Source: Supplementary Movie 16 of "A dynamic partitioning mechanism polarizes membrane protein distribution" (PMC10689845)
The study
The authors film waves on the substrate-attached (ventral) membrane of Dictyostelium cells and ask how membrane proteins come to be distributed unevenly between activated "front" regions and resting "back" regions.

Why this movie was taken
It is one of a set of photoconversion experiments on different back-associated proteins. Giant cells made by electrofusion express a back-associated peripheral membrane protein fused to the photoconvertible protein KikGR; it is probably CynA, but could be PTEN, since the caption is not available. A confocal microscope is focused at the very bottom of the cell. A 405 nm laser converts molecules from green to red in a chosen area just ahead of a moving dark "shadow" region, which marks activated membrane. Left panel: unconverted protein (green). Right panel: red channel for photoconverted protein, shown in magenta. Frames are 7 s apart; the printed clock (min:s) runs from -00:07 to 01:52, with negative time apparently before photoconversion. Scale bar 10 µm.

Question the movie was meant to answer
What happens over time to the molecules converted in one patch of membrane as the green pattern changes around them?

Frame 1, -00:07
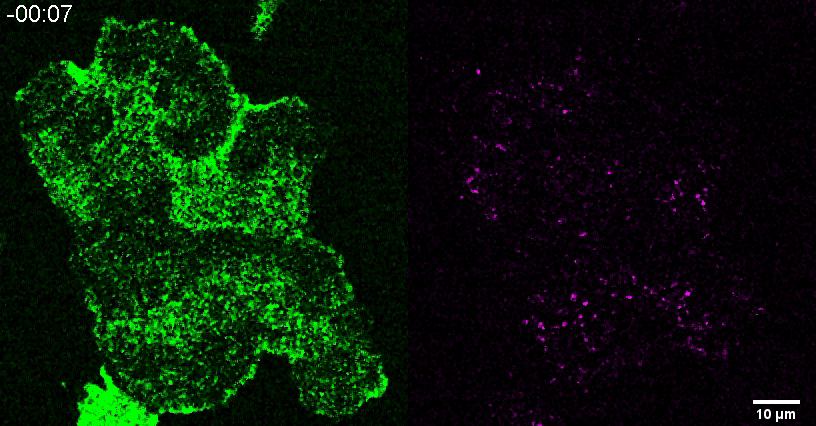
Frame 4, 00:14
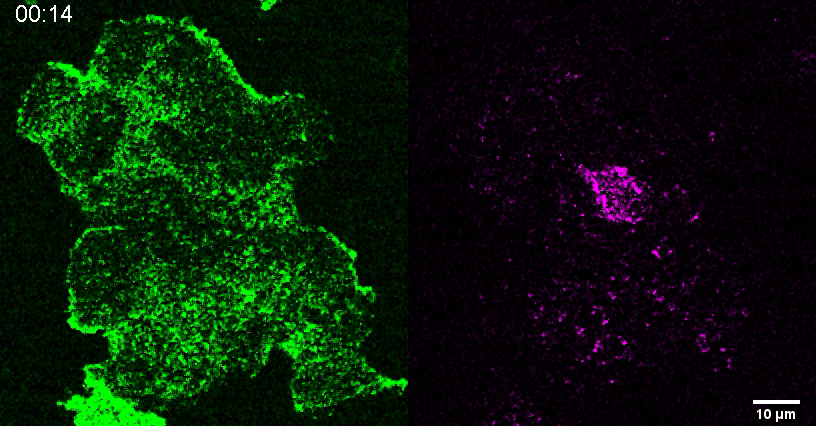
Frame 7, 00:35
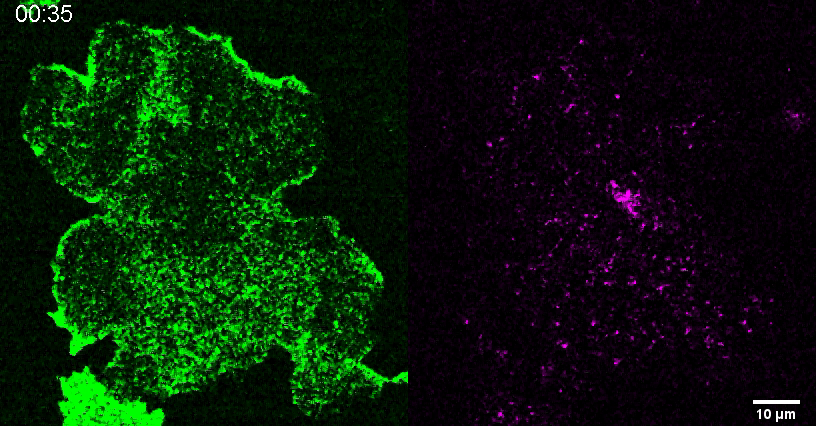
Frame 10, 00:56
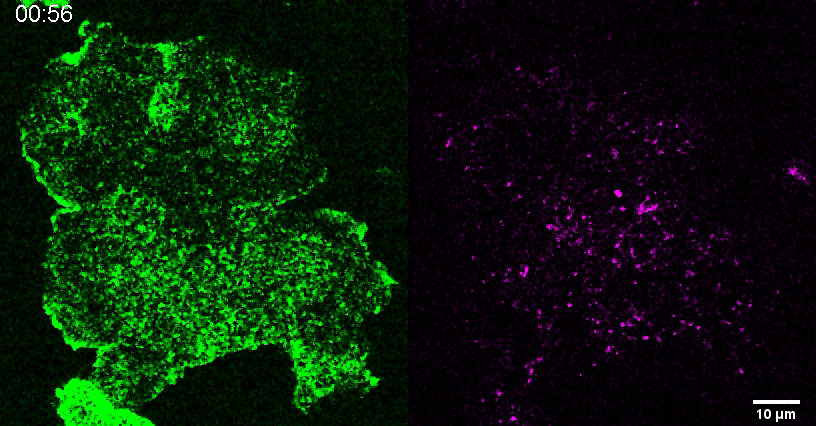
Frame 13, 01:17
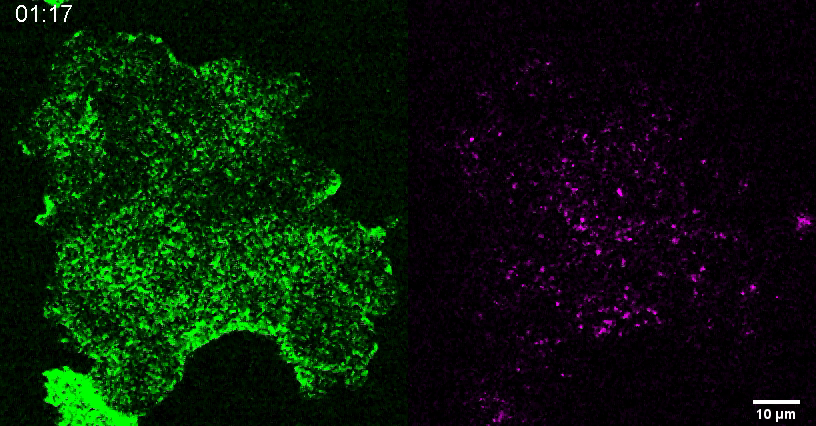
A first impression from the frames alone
Tagged signal dips and then recovers, reappearing in refilling membrane across a still-depleted gap. The cohort shrinks to a small clump by 00:42-00:49. From 00:28, tagged puncta appear left of the waist where unconverted protein refills, while the membrane between stays depleted. The earlier measurement put whole-membrane tagged signal at about half its starting value at 00:42 and above four fifths by 01:03-01:17. Bleaching cannot reverse, so release where fronts pass and rebinding where membrane returns to rest is the simplest reading. Fast, dilute sideways spread through the fronts is still possible because sparse signal is undercounted.

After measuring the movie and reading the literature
Tagged PTEN leaves its patch, reappears nearby
In one cell, PTEN molecules tagged in one patch of membrane leave that patch as active waves cross it and part of the tag turns up in nearby membrane that refills beyond a dim gap, but the reported drop of total signal to half is mostly not secure and the route the molecules take is untested.

What speaks against the finding comes first. The dip of total tagged signal to half at 42 s is in the raw sums, but red per green falls at 42-49 s far from the patch too, where there is little converted protein. After that correction the low is about 67-73% at 28-42 s, with 71% again at 77 s. The file is display-scaled and clipped. Control sums drift by tens of percent without known release, and CynA shows no dip and recovery, though its green fades. The dip therefore cannot carry the argument for release and rebinding.

The rest holds in one PTEN cell. The caption names PTEN, not CynA. Patch signal falls to about 28% by 63 s, as in Fig. 4e. Tag then appears in membrane that refills beyond dim ground. Selecting pixels by green refill only and leaving out the patch, red gained per green gained within 12 µm of the patch edge exceeds that beyond 20 µm in 7 of 7 overlapping windows, with separate 95% intervals in 4 of 7. In two non-overlapping windows, 4 of 4 near regions gave 0.16-0.28, and 4 of 5 farther ones 0.11 or less. Some tag was outside the square already at 0 s, and the gap is dim, not empty.

CynA limits the scope. In 1 cell, far refill also gained tag, so local supply is not shown for shuttling proteins in general.

How the molecules travel is untested. Release at fronts is the paper's conclusion, and its single-molecule lifetimes for PTEN, 16 s in front and 50 s in back membrane, allow both release and travel along the membrane. Local rebinding is known: PTEN hops up to 2 µm, in about 8% of dissociations. Spread of roughly 0.5 µm²/s (inferred) lies between reported membrane diffusion and free cytosolic diffusion (established knowledge). I give 45% to release with short-range rebinding, 40% to mainly lateral spread and 10% to a mixed pool in the first minute.

The paper reports the loss but follows only the converted area; Supplementary Fig. 9c shows scattered red at 84 s without marking it, and Supplementary Fig. 10d gives flow angles only. "Vanished" is thus too strong for this cell. What is new is small: a one-cell population view of a known rebinding protein. Unclipped raw data from all 11 PTEN cells, with the near-versus-far refill test and a cytosolic plane, would settle it.

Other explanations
(a) Mainly lateral spread along the membrane through fronts: about 40%. For: no robust dip; gap not empty; radial decay; patch brightness holds until 28 s while the patch shrinks; the source's back lifetime of about 50 s leaves time to travel; the source's patch flow vectors align with the wave for PTEN (Supplementary Fig. 10d). Against: an earlier study of PTEN G129E gives diffusion 0.04-0.13 µm²/s for 96% of molecules and fast dissociation, slower than the spread here; front lifetime is only 16 s.
(b) Release into a cell-wide cytosolic pool and rebinding anywhere: about 10% for PTEN in the first minute. Against: little tag in far refill early. For: far refill values rise to 0.10-0.15 in the 3 late windows, and CynA far refill does gain tag.
(c) Most of the dip's size is measurement (red gain or focus, clipping): about 65%; far red falls in the same frames.
(d) The near red is bleed-through or spontaneous conversion: about 5%; far refill is the control.

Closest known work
Nearest: PMC4161299 (Yasui 2014, opened in part): single PTEN molecules in Dictyostelium leave and rebind within 2 µm and 133 ms. Same: PTEN rebinding near where it left. Differs: single molecules, no passing fronts. PMC3542079 (opened by keyword): PTEN binding states, diffusion and lifetimes. PMC6203803 (opened by keyword): PIP3 speeds PTEN dissociation. PMC3199247 (abstract only): PTEN and actin patterns. Source PMC10689845 (opened): loss from the patch and release. Left as new: in one cell, a converted PTEN population seen in nearby refilling membrane more than in distant refilling membrane during the first minute. None of 6 searches returned that.

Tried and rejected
Whole-membrane sum as a measure of release (far membrane dips too). Cell-wide lifting (green peaks at 42 s). Bleed-through as the source of near red. First refill selection, 7-20 µm from patch centre, could include patch corners; replaced by distance from the patch edge. Claim of local supply as a general rule for shuttling proteins: dropped after the CynA test. Masked totals for the PKBR1 second and Gβγ first examples: panel registration not secured, not used. Gaussian width fits unstable, not used.

